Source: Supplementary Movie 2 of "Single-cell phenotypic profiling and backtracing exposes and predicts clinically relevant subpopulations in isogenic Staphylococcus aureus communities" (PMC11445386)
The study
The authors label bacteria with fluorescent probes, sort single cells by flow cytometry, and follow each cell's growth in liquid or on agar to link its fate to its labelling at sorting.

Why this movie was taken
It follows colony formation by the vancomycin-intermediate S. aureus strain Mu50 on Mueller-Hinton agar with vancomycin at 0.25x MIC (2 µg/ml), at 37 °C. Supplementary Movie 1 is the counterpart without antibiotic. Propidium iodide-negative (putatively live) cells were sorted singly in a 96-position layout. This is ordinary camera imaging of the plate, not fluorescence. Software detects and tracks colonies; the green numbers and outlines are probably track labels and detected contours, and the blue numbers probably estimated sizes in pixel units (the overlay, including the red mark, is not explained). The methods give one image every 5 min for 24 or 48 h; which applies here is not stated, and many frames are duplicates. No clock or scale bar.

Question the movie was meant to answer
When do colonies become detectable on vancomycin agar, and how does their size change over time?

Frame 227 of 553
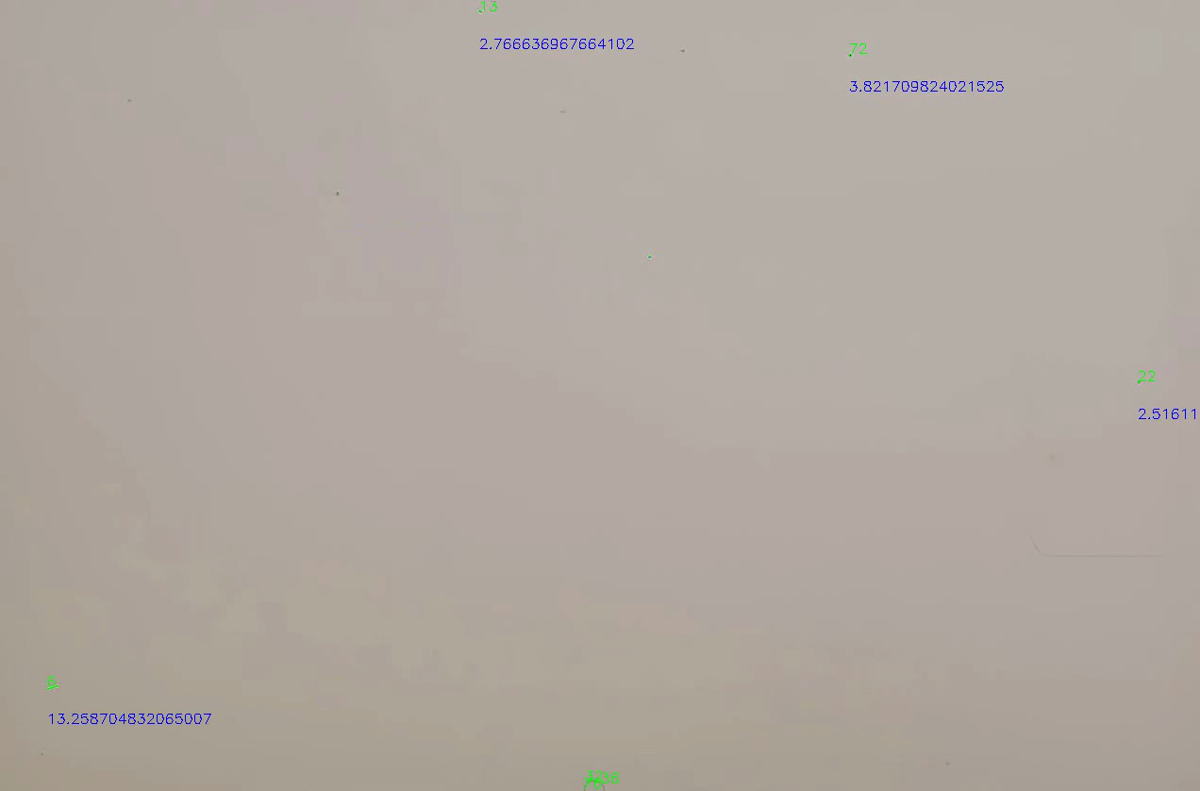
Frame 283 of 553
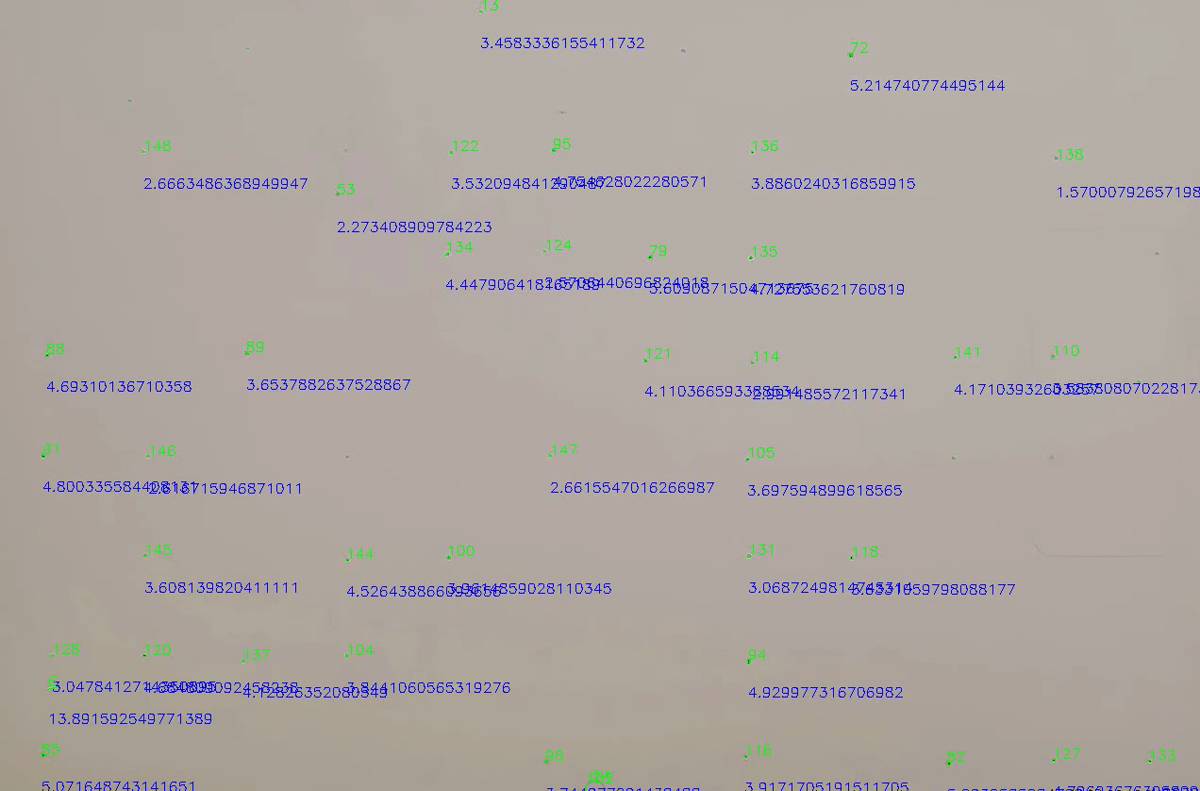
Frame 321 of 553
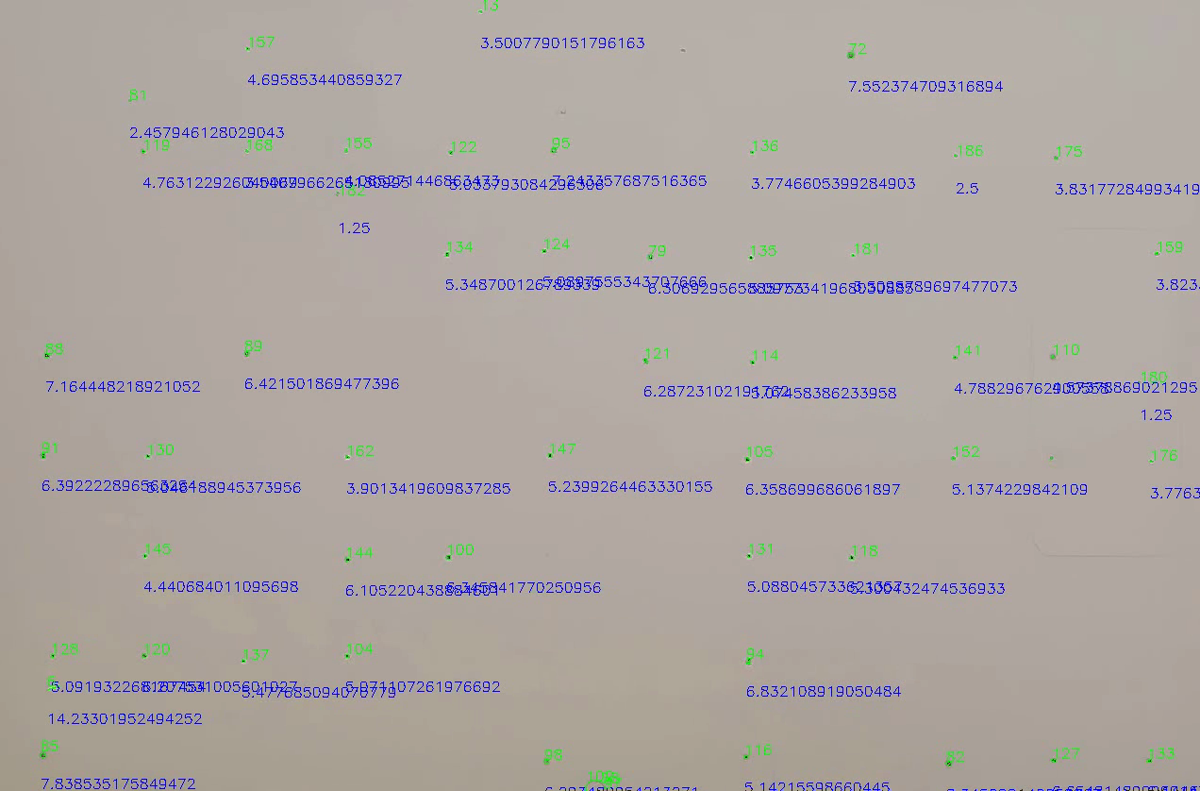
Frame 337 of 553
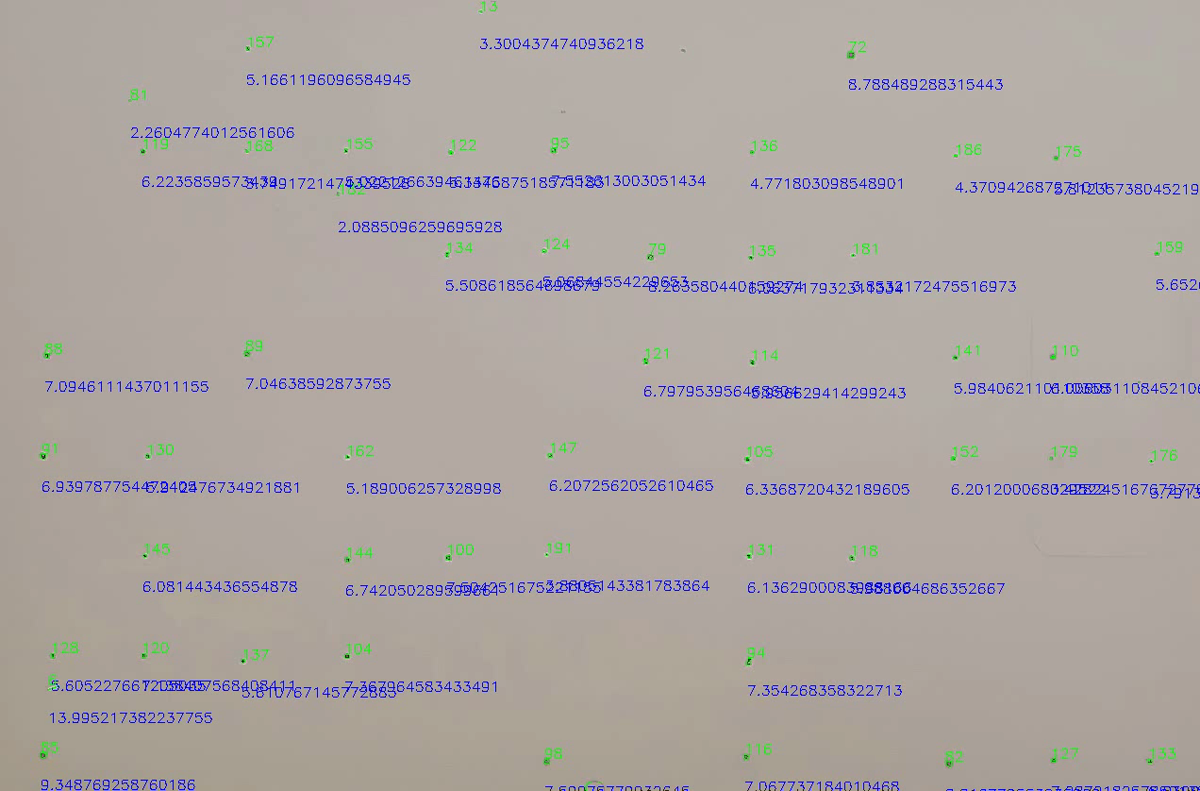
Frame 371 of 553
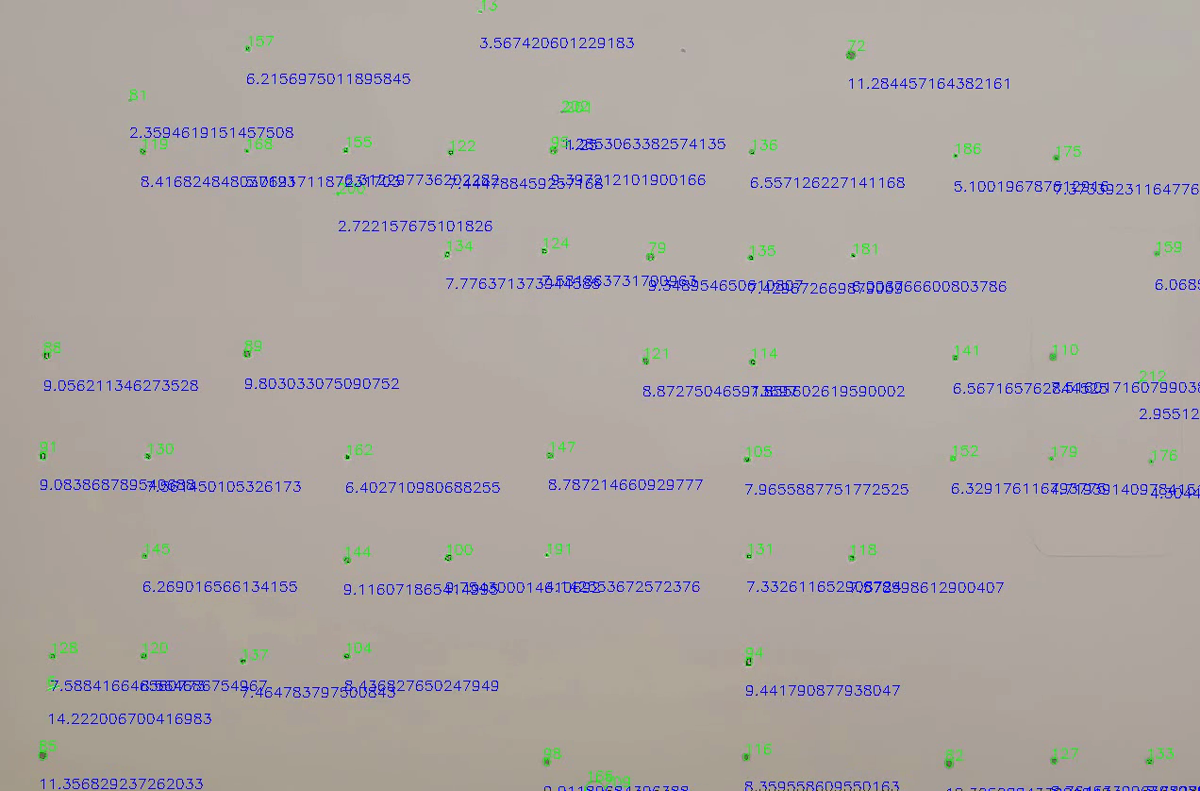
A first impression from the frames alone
Colony recruitment stops abruptly, splitting founders into two fates instead of leaving a long tail of late growers. Frames: all 47 lattice colonies are labelled between about frame 205 and 332, then no new site appears in the remaining 221 frames, about 18 h at an assumed 5 min per frame. A single broad lag distribution would probably keep yielding stragglers. Notes: the antibiotic-free plate filled all 96 sites. Established: an MIC is normally measured with many cells, so isolated cells can be more susceptible, and vancomycin-intermediate strains can be heterogeneous. Inference: at 0.25x MIC, about half of single dye-excluding Mu50 cells may fail outright or arrest, while the rest commit to sustained growth. A failure rate this high so far below the MIC is not explained by the background.

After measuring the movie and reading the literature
Half the single cells fail; few late colonies
On agar with a low vancomycin dose, 47 of 96 positions given a sorted single bacterium made colonies, all within a limited span of hours, and the other 49 stayed blank to the end of the 46-hour recording, a split the source paper already reports and plots.

What cannot be tested comes first. No image shows that a blank position received a cell, blank positions were not moved to drug-free medium, and recording ends at about 46 hours. Death, arrest and permanence are therefore inferred.

What is seen: on the drug-free plate 96 of 96 positions gave a colony. On vancomycin at a quarter of the inhibitory dose 47 of 96 did. The 49 blanks are scattered like random draws. All 47 colonies get their first software label between frames 205 and 332, and none of the 49 blanks is labelled later. Blank positions show no darkening above noise; the one high reading is the blue number of a neighbouring speck. The camera method misses lineages smaller than those typical of frames 270-300.

Two measurements go against the first reader. The quiet period is 18 hours only by first labels; by colony darkness it is 12 to 7 hours, depending on the size required, and the paper's own plot leaves about 7. And recruitment does not stop abruptly: the last colony lies about two to two and a half standard deviations after the mean of one symmetric peak. The distribution simply ends.

The core inference survives. If the blanks were the unseen part of one slow population, 18 to 30 more colonies should have appeared; none did. A model with a non-growing fraction is better by 58 to 156 AIC units across all onset definitions and shapes tried. A separate population appearing after 46 hours is not excluded: slow vancomycin-intermediate strains form colonies after 72 hours, although Mu50 had a stable MIC.

The best explanation is that about half of the founders fail in the drug. Whether a prior cell state or chance decides this is untested here.

The result is already in the source. It states that 55% of single cells formed colonies at this dose, counts 498 no-growth events of 958, and plots this movie with n = 47 against 96. Its still plates show the same partial filling at 48 hours. This plate agrees with the larger set (p = 0.91). Failure far below the MIC is also known elsewhere: single Pseudomonas cells establish at 55-73% at one sixteenth of the streptomycin MIC, and only about half of E. coli cells formed colonies at 0.6 of the MIC of bactericidal drugs. What remains is a modest statistical refinement from one plate.

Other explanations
1. Missed delivery or dead cells. Against: control 96/96, random layout, Fig. 5C dose response, label differing by fate over 958 events, sorter about 95-100% efficient. For: this plate's own delivery is not imaged; in Supp. Fig. 7, column 12 is blank on both photographed 48 h Mu50 plates at 2 ug/ml, so some layouts may leave positions unsorted (inference). In the movie column 12 has 3 colonies. 47/96 matches the paper's 460/958 (p = 0.91). About 4%.
2. A separate later population (slow VISA, colonies after 72 h). For: known in S. aureus (PMC5655046); the source saw 72 h colonies after acid stress. Against: Mu50 had a stable MIC on prolonged incubation. Not testable in 46 h. About 20% for an appreciable share.
3. One broad lag distribution: rejected within the window for normal, lognormal and log-Gumbel shapes at every threshold; a heavier tail or mixture is rival 2.
4. Lineages arrested below camera detection: not excluded; a form of founder failure.
5. Cell-state differences against chance birth and death: the paper favours the first as necessary but not sufficient; E. coli and Pseudomonas work favours chance. The movie cannot separate them.

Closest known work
Nearest: PMC11445386 (source, opened): same fraction, fates and onset plot. Left as new: only the formal test excluding one broad lag within the recording, on one plate.
PMC5847335 (opened passages): single E. coli on agar with bactericidal drugs, vancomycin among them; plating efficiency falls gradually, about 0.5 at 0.6x MIC, survivors not heritably resistant, fluctuating microcolonies. Differs in species and dose; no macrocolony onset test seen in the passages read.
PMC7431077 (opened passages): single resistant Pseudomonas cells establish 55-73% at 1/16 MIC and 3-5% at 1/8 MIC of streptomycin, with extended lag. Shows failure far below MIC is known; liquid, other drug.
PMC9065960 (opened passages): E. coli beta-lactamase mutants fail to establish well below MIC on agar and in liquid.
PMC5655046 (opened passages): slow-VISA colonies after 72 h; why 46 h cannot prove permanent failure.
PMC7528005 and PMC6172231 seen in search only.

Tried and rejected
Frame duplication: no consecutive main-movie frames share an overlay. Spatial pattern of blanks: random. Growth at blank sites: none; the single high reading is overlay text. Size classes as separate fates: among the 47, final size follows onset (r = -0.87) far more than growth rate (r = 0.28). Broader lag under drug: depends on detector (label SD 26.6 against 9.5; 20-px pixel SD 29 against 25; 4-px 32 against 29), and centred pixel distributions did not differ by KS (p = 0.25) though Levene did (p = 0.002), so not claimed. Two control sites with false early pixel onset from overlay or background were dropped in a check. My earlier statement that the quiet run is 7-18 h stands after refitting at every threshold.

